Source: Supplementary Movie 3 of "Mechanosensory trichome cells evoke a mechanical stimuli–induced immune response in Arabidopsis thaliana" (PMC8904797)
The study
The authors apply falling water drops, gentle brushing or single-trichome flicking to leaves of Arabidopsis thaliana and test how the leaves respond, using gene expression, calcium imaging and infection assays. Trichomes are hair-like cells that project from the leaf epidermis.

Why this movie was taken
It is a close side view of one trichome on a leaf of a wild-type (Col-0) plant carrying 35Spro:GCaMP3, a reporter of cytosolic calcium (green, brighter when calcium rises). The trichome neck is flicked by hand with a silver chloride wire; the moment of the flick is not stated. The methods give a 2-week-old seedling for single-trichome flicking. Single panel, fluorescence stereomicroscope. The printed clock runs from 0.0 to 219.7 s over 351 frames, about 0.63 s apart if evenly spaced. Scale bar 0.1 mm.

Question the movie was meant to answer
Does cytosolic calcium change in the trichome or in the surrounding leaf after the flick, and if so where and when?

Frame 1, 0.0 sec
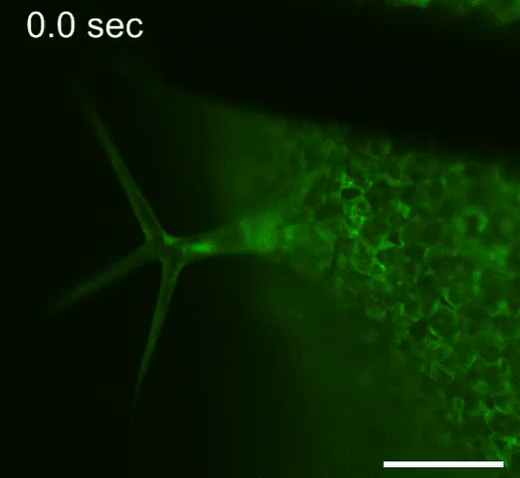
The trichome here is a single giant epidermal cell, with a stalk that splits into three tapering branches, seated in a ring of socket (skirt) cells on the leaf. Its stiff wall makes it a lever: work elsewhere suggests that bending the branches or stalk concentrates strain at the flexible base, where it could open mechanosensitive calcium channels. Resting plant cells pump calcium out of the cytosol into the wall space, vacuole and ER, so even brief channel opening can raise cytosolic calcium steeply. The flick asks whether such a rise occurs in the trichome, in the surrounding leaf cells, or in both, and in what order.

For now the system looks at rest. GCaMP3 is dim along the branches and shows no wave front or ring of raised signal around the base. Leaf cells carry the reporter as thin outlines around dark interiors, as expected when a large vacuole presses the cytosol against the wall. The bright patch in the stalk just below the branch point is probably pooled cytoplasm around the nucleus, and the brighter base and scattered leaf patches may likewise reflect cytosol thickness or expression. Because GCaMP3 is not ratiometric, only changes from this baseline will reveal calcium signals.

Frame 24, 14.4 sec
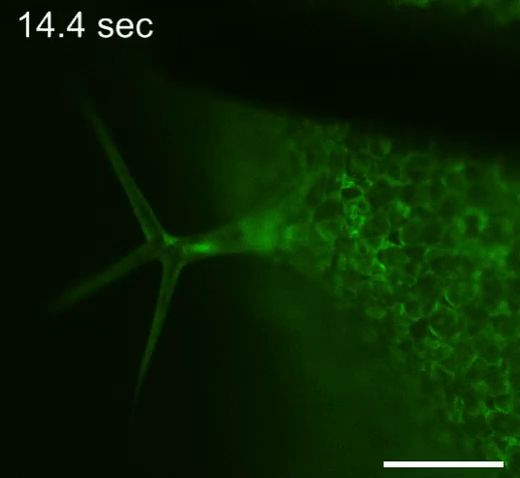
The trichome and the leaf cells stay at resting calcium for these 14 seconds. GCaMP3 neither rises in the stalk and branches nor spreads through the cells around the base, and the trichome holds its position, so the flick has probably not been delivered yet. The dark, blurred band across the leaf above the trichome is probably the out-of-focus wire, held clear of the trichome and hiding the leaf cells behind it. A steady signal at rest means calcium leak into the cytosol is being matched by pumps and exchangers, at least as far as this reporter can resolve.

The bright patch below the branch point, the brighter base and the brightest leaf cells keep the same places and the same intensity to within a few percent. That favours the earlier reading that they mark thicker cytosol or stronger expression rather than brief calcium transients, though a sustained local difference in calcium cannot be excluded. This quiet stretch gives the baseline for judging a later rise.

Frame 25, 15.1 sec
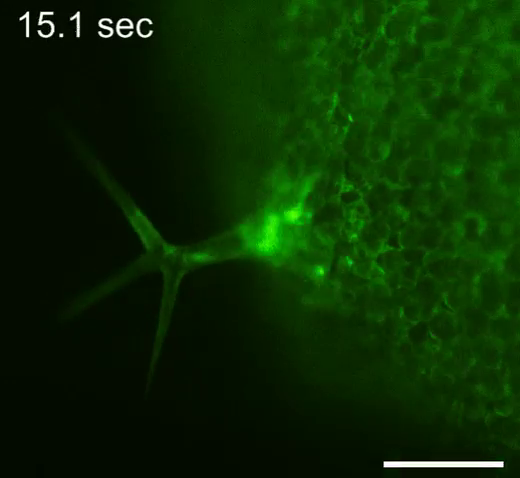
Cytosolic calcium has jumped at the foot of the trichome within one 0.6-second frame, almost certainly because the flick is being delivered. The trichome has been pushed about 12 µm sideways, and the wire's blurred shadow has crossed from the leaf above the trichome to the leaf edge below it. GCaMP3 at the foot is up about 1.7-fold where the stalk meets the leaf, in patches and an arm reaching into the adjoining base cells, with a small spot just beyond.

The stalk and branches brighten little, and leaf cells farther out stay near baseline. That fits strain focused at the flexible base, probably opening mechanosensitive channels that admit calcium, though its source is not visible. Trichome foot and skirt cells overlap in this view, so which rose first is unresolved. Movement or focus could contribute, but hardly explains so large and local a rise. Bright spots in the leaf that the wire had hidden have no baseline.

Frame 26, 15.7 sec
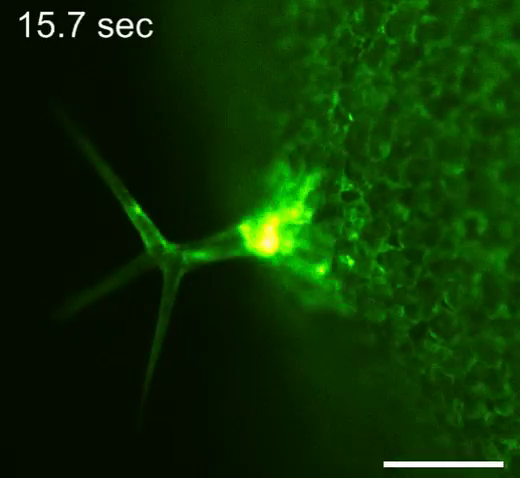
The calcium rise at the trichome foot is still climbing steeply and is recruiting more of the surrounding base cells. Within 0.6 seconds GCaMP3 fills the foot right up to the sharp edge where the stalk begins, and its core nears the top of the display range, so the true peak may be hidden. Calcium entry or release must still be outpacing the pumps, though the reporter's own binding delay adds to the apparent climb.

The elongated cells fanning from the base brighten on both sides, roughly 0.05–0.1 mm from the core, while leaf cells beyond stay near baseline. Much of this is brightening in place where signal was already faint, so it could reflect strain shared across the skirt cells as well as calcium or another signal passing between cells.

The stalk lags far behind, which supports a response centred on the base. A branch brightens slightly, with a small spot along it, but the trichome has moved and refocused, so this is weak evidence for calcium there.

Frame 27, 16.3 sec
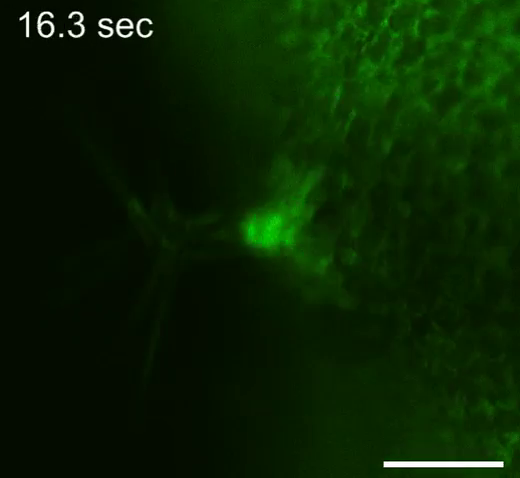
The foot of the trichome and its skirt cells probably still hold high calcium, and the sudden dimming is unlikely to mean that pumps have cleared it. GCaMP3 also falls in the stalk, the branches and nearby leaf cells that never joined the response, in just 0.6 seconds, so the out-of-focus wire has probably swept back across and blocked light. The foot remains the brightest structure, and the same fan of base cells still stands out.

The trichome is moving again: faint doubled outlines of the stalk and branches suggest it swung during the exposure, or that two moments are blended, while the foot stays nearly in place. That fits a stiff lever hinging at its base. This looks like the wire's return stroke, which could renew strain there. The upper leaf keeps about its earlier brightness only because it lies outside the shadow, so it is not a calcium wave.

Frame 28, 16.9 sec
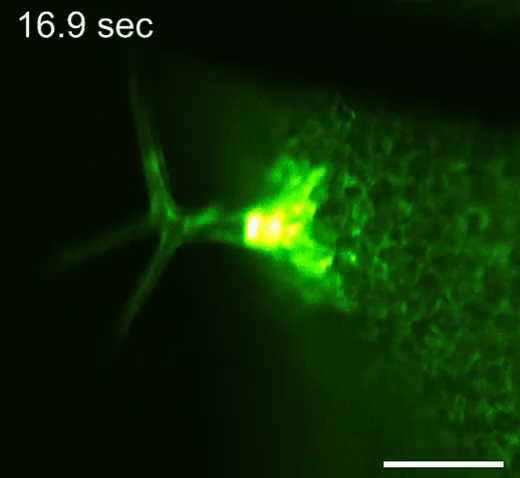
The foot of the trichome and its skirt cells are carrying very high cytosolic calcium. GCaMP3 now saturates the display in two patches at the foot, so the true peak is hidden. The stalk, branches and leaf reappear in the same 0.6 seconds, which supports the wire's shadow as the cause of the last dimming; the dark band now over the upper leaf is probably the wire moved aside. Calcium therefore probably stayed high or kept climbing behind that shadow, though how much the second stroke added cannot be separated.

The skirt cells brighten strongly but still reach only about 0.1 mm from the core. The response is intensifying within the same fan rather than sweeping outward, as expected if those cells share the strain, although fast cell-to-cell signalling is not excluded. A few small spots just beyond are bright, while most leaf cells stay dim. The stalk stops the strong signal at a sharp edge, and the branches, now at new angles, show no comparable rise.

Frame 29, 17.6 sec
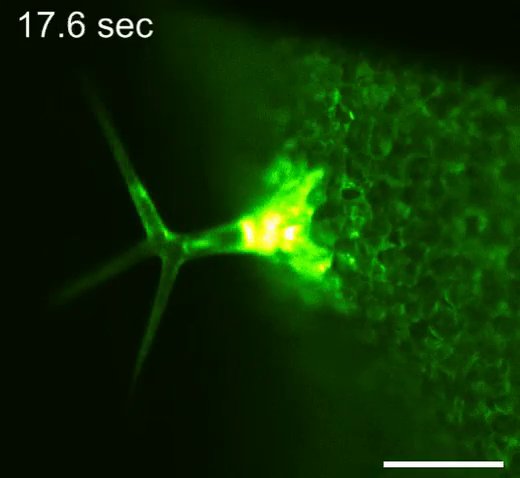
The foot of the trichome and its skirt cells are holding very high calcium, and the strongest signal now reaches deeper into the base. GCaMP3 near the stalk edge stays near the display limit in a narrower patch, while a third patch on the leaf side becomes saturated. Calcium may be rising later in those deeper cells, but the foot has tilted with the stalk, so altered focus or overlap could also redistribute the brightness.

The responding fan has hardly widened in these 0.7 seconds, so no wave is visibly leaving it yet. Leaf cells above reappear because the wire's shadow has moved off, not because they have responded.

The stalk has swung back and sharpened. It and the branches are brighter than at rest, roughly 1.2- to 1.5-fold even when the light is summed across their whole width, which refocusing alone should not do. A small calcium rise in the trichome's own cytosol is possible, though far below the four- to five-fold rise at the foot. The bright edge at the foot turns with the stalk, so this boundary belongs to the structure itself. It may mark the top of the skirt-cell collar, which would place much of the signal in skirt cells.

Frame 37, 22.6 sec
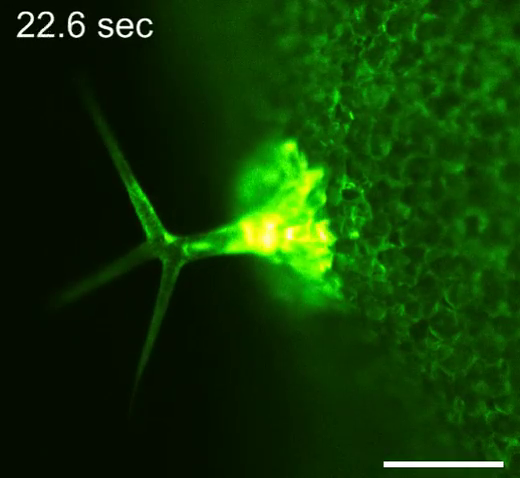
Calcium is now spreading outward from the trichome base, with new cells joining after the trichome has stopped moving. GCaMP3 rises in place in a cell at the upper tip of the fan, and then in a previously dim gap on the leaf side of the foot, while a blurred zone on the stalk side also brightens. The front advances only about 15–20 µm in 5 seconds, roughly 3–4 µm/s, and leaf cells just past its jagged edge stay near baseline. Such late, cell-by-cell recruitment weakens my idea of strain shared at once for these outer cells. It suggests a relayed signal, perhaps through plasmodesmata or the wall space, though slow channel responses to the original bending remain possible.

At the core the saturated patches shrink slightly, so pumps may be starting to outpace calcium entry there. The lower stalk keeps brightening past the foot's edge for about 15–20 µm, along its margin, while the foot no longer rises and the space just beside the stalk hardly changes. Glow should follow the foot and spill to both sides, so calcium is probably rising in the trichome's own cytosol, a few seconds after the base. The upper stalk and branches settle at a modest 1.4- to 1.7-fold above rest.

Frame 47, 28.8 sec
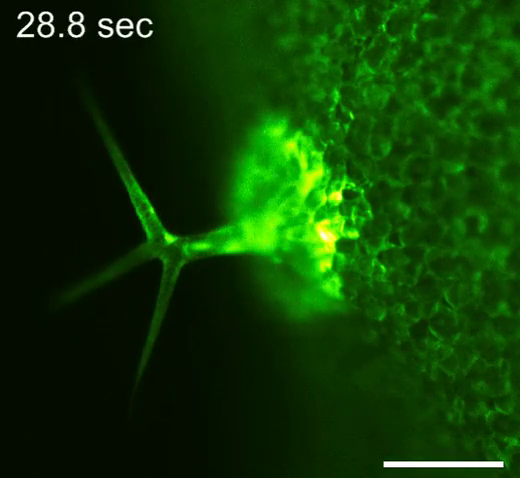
The calcium response is turning into an outward-moving ring: the foot of the trichome is recovering while cells farther out are still joining. GCaMP3 at the foot loses its saturation steadily and roughly halves over these 6 seconds, so pumps and exchangers there probably now outpace calcium entry. The inner skirt cells dim too, especially on the lower side, and their outlines reappear around dark interiors.

The strongest calcium signal now lies at the leaf-side rim. A small cell just beyond the old edge lights up around 25 to 26 seconds, its neighbours then brighten along their thin cytosol, and the blurred cells at the top of the fan extend the front as well. The front gains about 10–15 µm, roughly 2 µm/s, with the trichome still. That strengthens the case for a relay between cells, though the messenger is unknown.

The lowest stalk does not simply follow the foot. It peaks at about 25 seconds, when the foot is already falling, and stays high as the foot fades. That favours a delayed calcium rise inside the trichome over glow from the foot. The upper stalk and branches stay unchanged.

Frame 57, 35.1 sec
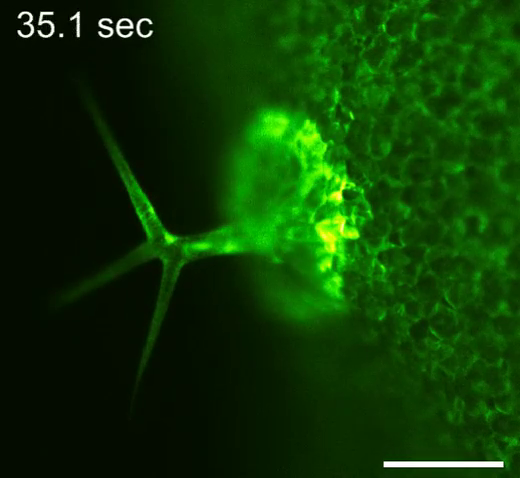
The calcium response is now a hollow ring that is losing speed. The trichome foot and the inner skirt cells keep recovering: GCaMP3 there falls smoothly, leaving a dim centre in which cell outlines show again, so calcium removal continues to outpace entry.

New recruitment is mostly at the upper end of the fan. Cells there brighten in place and move the front about 12–14 µm in 6 seconds, while the cells just behind them fade. Each cell therefore seems to fire a transient and then recover, as expected of a relay. On the leaf side, one or two cells at the rim brighten further, but the front gains only a few micrometres and leaf cells beyond stay at baseline. The rim's peak is also easing, so the messenger may be weakening with distance, or those cells may be less responsive.

The lower stalk recovers more slowly than the foot and is still about three-fold above rest, when the foot is back below twofold. That difference argues against glow from the foot and for a longer-lasting calcium rise in the trichome's own lower cytosol, although gathered cytoplasm could add to it.

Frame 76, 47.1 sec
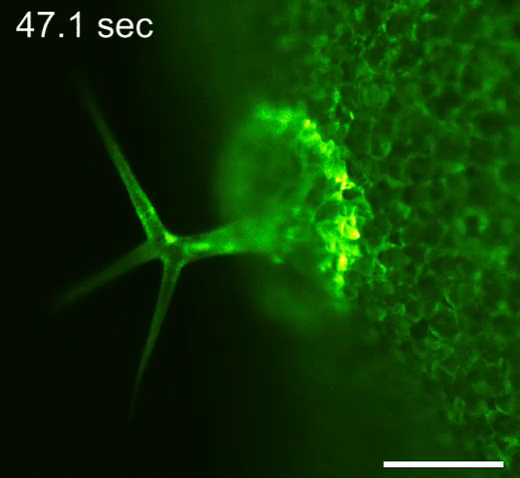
The calcium wave is slowing further, and the ring is thinning from the inside as cells recover behind a slowly moving front. Just inside the leaf-side rim, a broad cell that was among the brightest loses GCaMP3 signal, while smaller cells about 10–15 µm farther out brighten or hold. Peak calcium therefore still passes outward, but mostly among cells already at the rim. The front gains roughly 5–10 µm on the leaf side and at the blurred upper and stalk-side margin. That is below about 1 µm/s, against 2–4 µm/s earlier, and leaf cells beyond stay at baseline.

A fully self-renewing relay should keep its speed, so this slowing favours a messenger that spreads by diffusion and dilutes below the cells' threshold. In another study, bending Arabidopsis trichomes set off calcium waves from the trichome base that also slowed with distance, together with a similar wave of extracellular glutamate, and amino acid diffusion was proposed as the carrier [PMC9586480]. This reporter cannot show whether that happens here.

The trichome foot and inner skirt cells dim only slowly now, suggesting recovery there is well advanced. The upper stalk hardly changes.

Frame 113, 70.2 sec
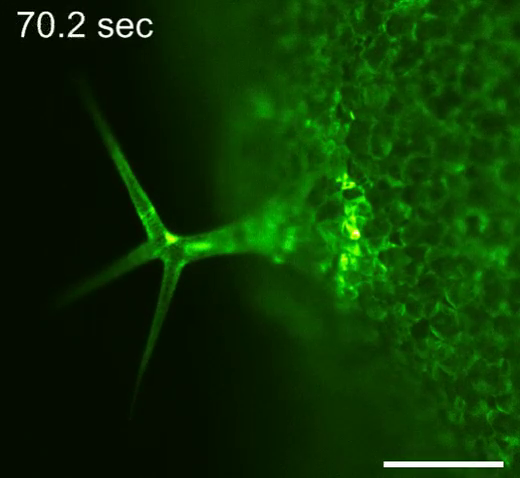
The calcium wave has almost stalled, and most of its last ring is now recovering. The front rests roughly 0.07–0.1 mm from the foot in this oblique view. On the lower leaf side it gains only about 5 µm in these 23 seconds, where GCaMP3 begins to rise faintly in cells just outside the rim. That supports a messenger fading toward the next cells' threshold.

Recovery does not simply follow the order of recruitment. The upper cells, among the last to join, fade over about 20 seconds to near leaf level, whereas the leaf-side rim thins but keeps a few bright cells, one of which peaks near the display limit at about 62 seconds. Those cells may still be admitting calcium or clearing it slowly, although thicker cytosol or stronger expression could exaggerate the difference.

From about 55–60 seconds the leaf-side part of the foot brightens modestly as a patch in the lower stalk dims, and the cytoplasm at the branch point brightens by about a quarter. These could be small second calcium rises, but cytoplasm moving within the trichome is at least as likely, since GCaMP3 cannot separate calcium from the amount of reporter.

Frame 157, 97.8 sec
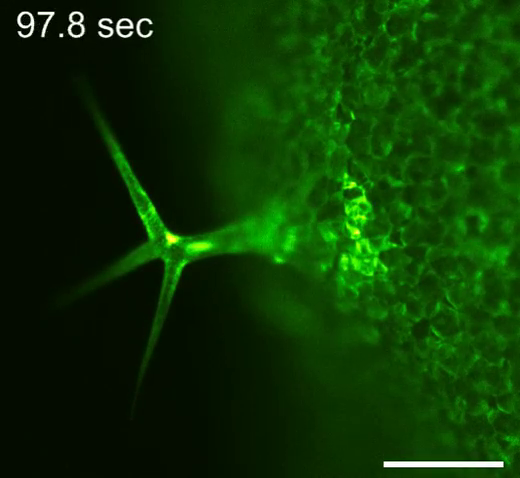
The calcium wave is still creeping outward at the lower end of its leaf side. From about 75 seconds, GCaMP3 brightens in a few small cells just outside the old edge there, moving the front perhaps 10–15 µm in 28 seconds, about 0.5 µm/s. Such slow, patchy recruitment fits a dilute messenger crossing threshold first in the most sensitive or best-connected cells.

Behind this edge, the brightest rim cell loses its near-saturated signal, the lowest rim cells dim, and the blurred upper patch fades, so calcium clearance continues. The remaining upper rim cells show bright outlines around dark vacuoles, as expected for a cytosolic signal. An inner cell between foot and rim brightens again by about 84 seconds and peaks near 92, perhaps a second transient, though moving cytoplasm could do the same.

The foot stays steady. The upper stalk patch, the branch point and one or two branches brighten by a fifth to a quarter, with no spreading front, so cytoplasmic movement or focus is as likely as calcium.

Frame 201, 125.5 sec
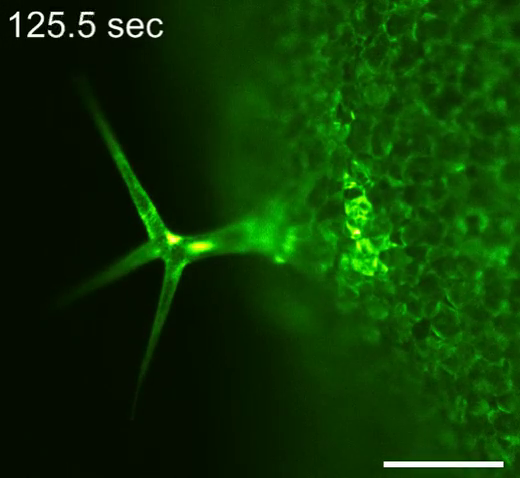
The calcium response has become a slow, lingering signal in the rim with a front that still creeps. On the lower leaf side the outer edge holds its place over these 28 seconds, but along the middle of the rim a band of cells just outside it gains about a third more GCaMP3 than the distant leaf does, carrying the front some 10 µm outward. One or two small cells just beyond the upper end of the rim also brighten along thin outlines, clearly by about 125 seconds. Recruitment at different times around the rim fits a dilute messenger reaching cells of unequal sensitivity or connection.

The inner cell that had brightened again now fades, so its second rise was temporary, whether calcium or moving cytoplasm. The innermost cells of the lower rim dim too, while their outer neighbours peak at about 107 seconds and only begin to ease. More than 100 seconds after the flick, some rim cells probably still balance calcium entry against removal at a raised level, or fire repeatedly too weakly to resolve.

The foot stays nearly steady. The patch in the upper stalk brightens gradually without spreading, which favours gathering cytoplasm over a calcium wave, though a local rise remains possible.

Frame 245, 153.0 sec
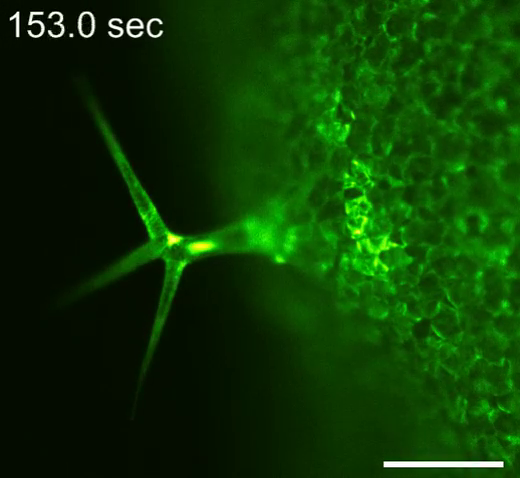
The calcium response is still flickering on in scattered cells at its margin more than two minutes after the flick, while cells behind them recover. The clearest change is a small cluster past the upper end of the rim, roughly 0.12 mm from the foot: its GCaMP3 signal builds gradually over most of these 28 seconds, across a gap of dim cells. It lies near the upper region that faded earlier, so this may be a second rise rather than first recruitment. Either way, the gap suggests that cells differ in sensitivity or connection to the messenger, rather than a smooth front reaching them all.

The cells at the top of the leaf-side rim also brighten. Lower down, the inner rim cells dim while their outer neighbours strengthen and the cell just beyond fills faintly, so peak calcium still shifts outward by perhaps 10 µm, far below 1 µm/s. Leaf cells farther out stay near baseline.

The foot, stalk and branches hold steady, so renewed calcium entry at the base is not visibly driving these late rises.

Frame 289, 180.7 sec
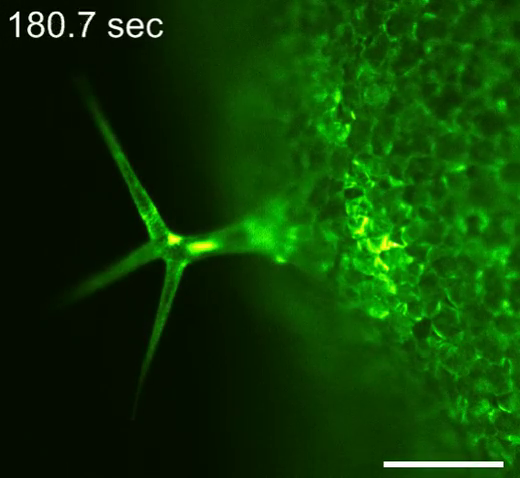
The calcium response advances along the lower leaf-side rim, where the outer edge had been holding its place. From about 150 seconds, and clearly by 163, GCaMP3 brightens in a small cell at the rim's lower tip and in an already faintly visible cell farther down, roughly 25–40 µm past the old edge, and both keep strengthening. They rise over the same period across dimmer tissue, which looks more like separate cells crossing a threshold than a tight neighbour-to-neighbour relay. A diffusing messenger with uneven access or sensitivity would fit, though it is not visible here.

Just behind them, a few cells at the outer side of the central rim climb to near the display limit for the first time, so the peak of the response has moved outward to them while inner rim cells fade. Upper rim cells and the detached cluster dim or hold, so those late rises are mostly passing. Thin outlines leafward of the upper rim brighten faintly, but the distant leaf also brightens by about 14%, which makes new recruitment there uncertain.

The foot and stalk show no matching rise, so these late signals appear sustained within the leaf. One out-of-focus branch brightens gradually by about a quarter, with no front linking it to the leaf.

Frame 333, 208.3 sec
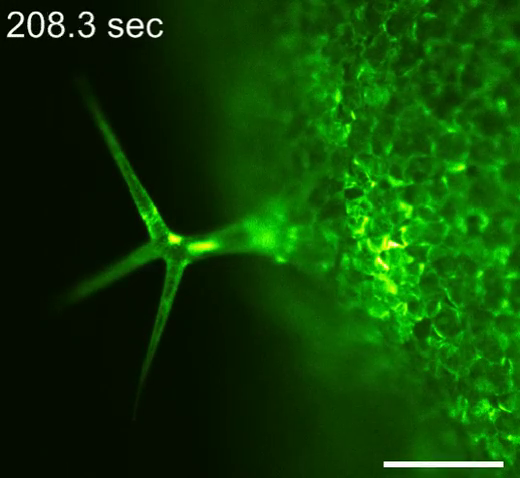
The calcium response is still slowly recruiting cells along its leaf-side margin more than three minutes after the flick. The clearest newcomer is a small cell 20–30 µm leafward of the upper rim: its GCaMP3 signal emerges by about 190–195 s and keeps strengthening in place. That supports the recruitment I called uncertain there. At the lower end, the cell at the rim's tip brightens until about 200 s and cells just past it also fill in, widening the patch by perhaps 10–20 µm, well below 1 µm/s.

Behind these cells, the bright upper rim cell and the detached upper cluster dim, and the cell below the tip peaks near 188 s and eases, while the central rim stays near the display limit. Cells therefore still rise and recover on their own schedules, as expected if a dilute messenger meets cells of differing sensitivity.

The foot and stalk stay within about a tenth of their earlier levels, and the out-of-focus branch keeps brightening slowly. The blurred leaf on the lower side of the foot brightens too, but so do distant leaf regions, by about 11%, so focus or lighting drift competes with a weak, broad calcium rise.

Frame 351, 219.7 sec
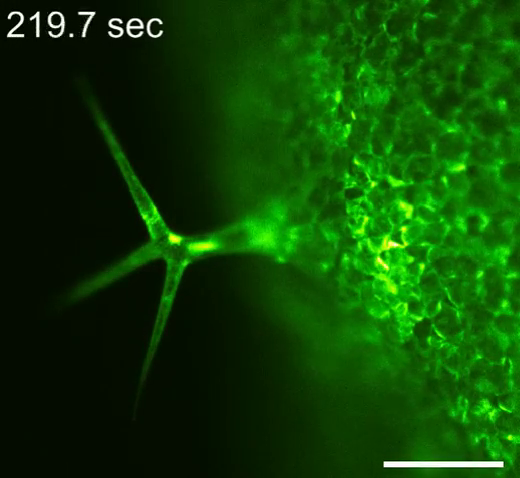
The calcium response is still unfinished when the recording ends, about 205 seconds after the flick, but it now changes only slightly. GCaMP3 keeps building in the newcomer leafward of the upper rim, and faintly in cells along the lower leaf-side edge, while the cell at the rim's lower tip has levelled off. The central rim stays near the display limit, and the detached upper cluster holds about level. No clear new front forms in these 11 seconds, so a few margin cells probably still admit or release calcium about as fast as they remove it.

The foot and branches hold steady and the upper stalk patch eases slightly, so the late activity persists in leaf cells without a visible renewed rise at the base. Overall, the movie shows a rapid rise around the trichome base, a delayed and probably genuine rise in the lower stalk, then a steadily slowing, patchy wave that leaves recovering cells behind it. That fits strain-triggered calcium entry followed by a diluting messenger, but one trichome and one reporter identify neither the channel nor the messenger, nor whether the trichome or skirt cells responded first.

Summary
The trichome acts as a stiff lever on a flexible base, and bending it probably opens mechanosensitive calcium channels there. Cytosolic calcium stayed at rest until 14.4 s. By 15.1 s, as the wire pushed the trichome aside, GCaMP3 had jumped at the trichome foot, and by 16.9 s the foot and adjoining skirt cells were at the display limit. A return stroke at about 16–17 s may have added to this. Calcium then rose in the lowest stalk, peaking near 25 s and outlasting the foot. From about 18–22 s, after the trichome had stopped moving, calcium rose in successively more distant leaf cells while the foot recovered, making a hollow ring by 35.1 s. The front advanced at roughly 3–4 µm/s up to 23 s, about 2 µm/s to 29 s, below 1 µm/s by 47 s, then a few tenths of a µm/s, pausing in some places while advancing in others. Margin cells were still active at 219.7 s, roughly 0.12–0.13 mm from the foot, while the inner cells had largely recovered. A messenger diluting as it spreads could explain this, but none was visible.

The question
The movie clearly shows cytosolic calcium rising in the surrounding leaf, and it probably shows a smaller rise in the trichome. The rise begins at the base between 14.4 and 15.1 s, fills the skirt region by 16.9 s, and is moving outward by 22.6 s; the 35.1 s frame shows the ring best. Frames at 125.5 and 219.7 s show lingering activity at the margin. The lower stalk brightens three- to four-fold over about 15–20 µm, later and for longer than the foot, while the space beside it hardly changes, so this is unlikely to be glow. The upper stalk and branches rise only about 1.4- to 1.7-fold within a few seconds and do not quickly recover; focus alone should not do this, but a calcium rise there is not proven. Trichome foot and skirt cells overlap, so which responded first is unresolved. The flick time is inferred, the wire's shadow hides some moments, and this is one trichome without an unflicked control. In the study's top view of flicked trichomes, one larger ring also keeps expanding ever more slowly for five minutes.

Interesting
First, the front slows steadily, yet single cells light up ahead of it across dimmer tissue (about 150–195 s). This could mean a diffusing messenger meets cells of differing sensitivity or connection. I am fairly confident of the slowing, less so of the cause. Other work found slowing calcium waves from bent trichomes together with extracellular glutamate waves, and proposed amino acid diffusion [PMC9586480]. Tracking both signals in flicked trichomes of glutamate-receptor-like or plasmodesmata mutants would test it here.

Second, several long-lasting rim cells were already brighter at rest (compare 0.0 and 125.5 s), by roughly a quarter on average. They may hold calcium high for longer, or simply contain more reporter or cytosol. The overlap is visible; its meaning is uncertain. A ratiometric calcium sensor, or normalising each cell to its own baseline, would separate these.

Third, patches in the upper stalk and at the branch point brighten from about 55 s to roughly three to four times rest by 125.5 s, then ease. Gathering cytoplasm, perhaps around the nucleus, seems likelier than a local calcium rise, with low confidence. The distant leaf also brightens by about two thirds by the end, which could be focus, lighting or a weak broad calcium rise. A nuclear marker plus a calcium-insensitive fluorescent protein would tell.

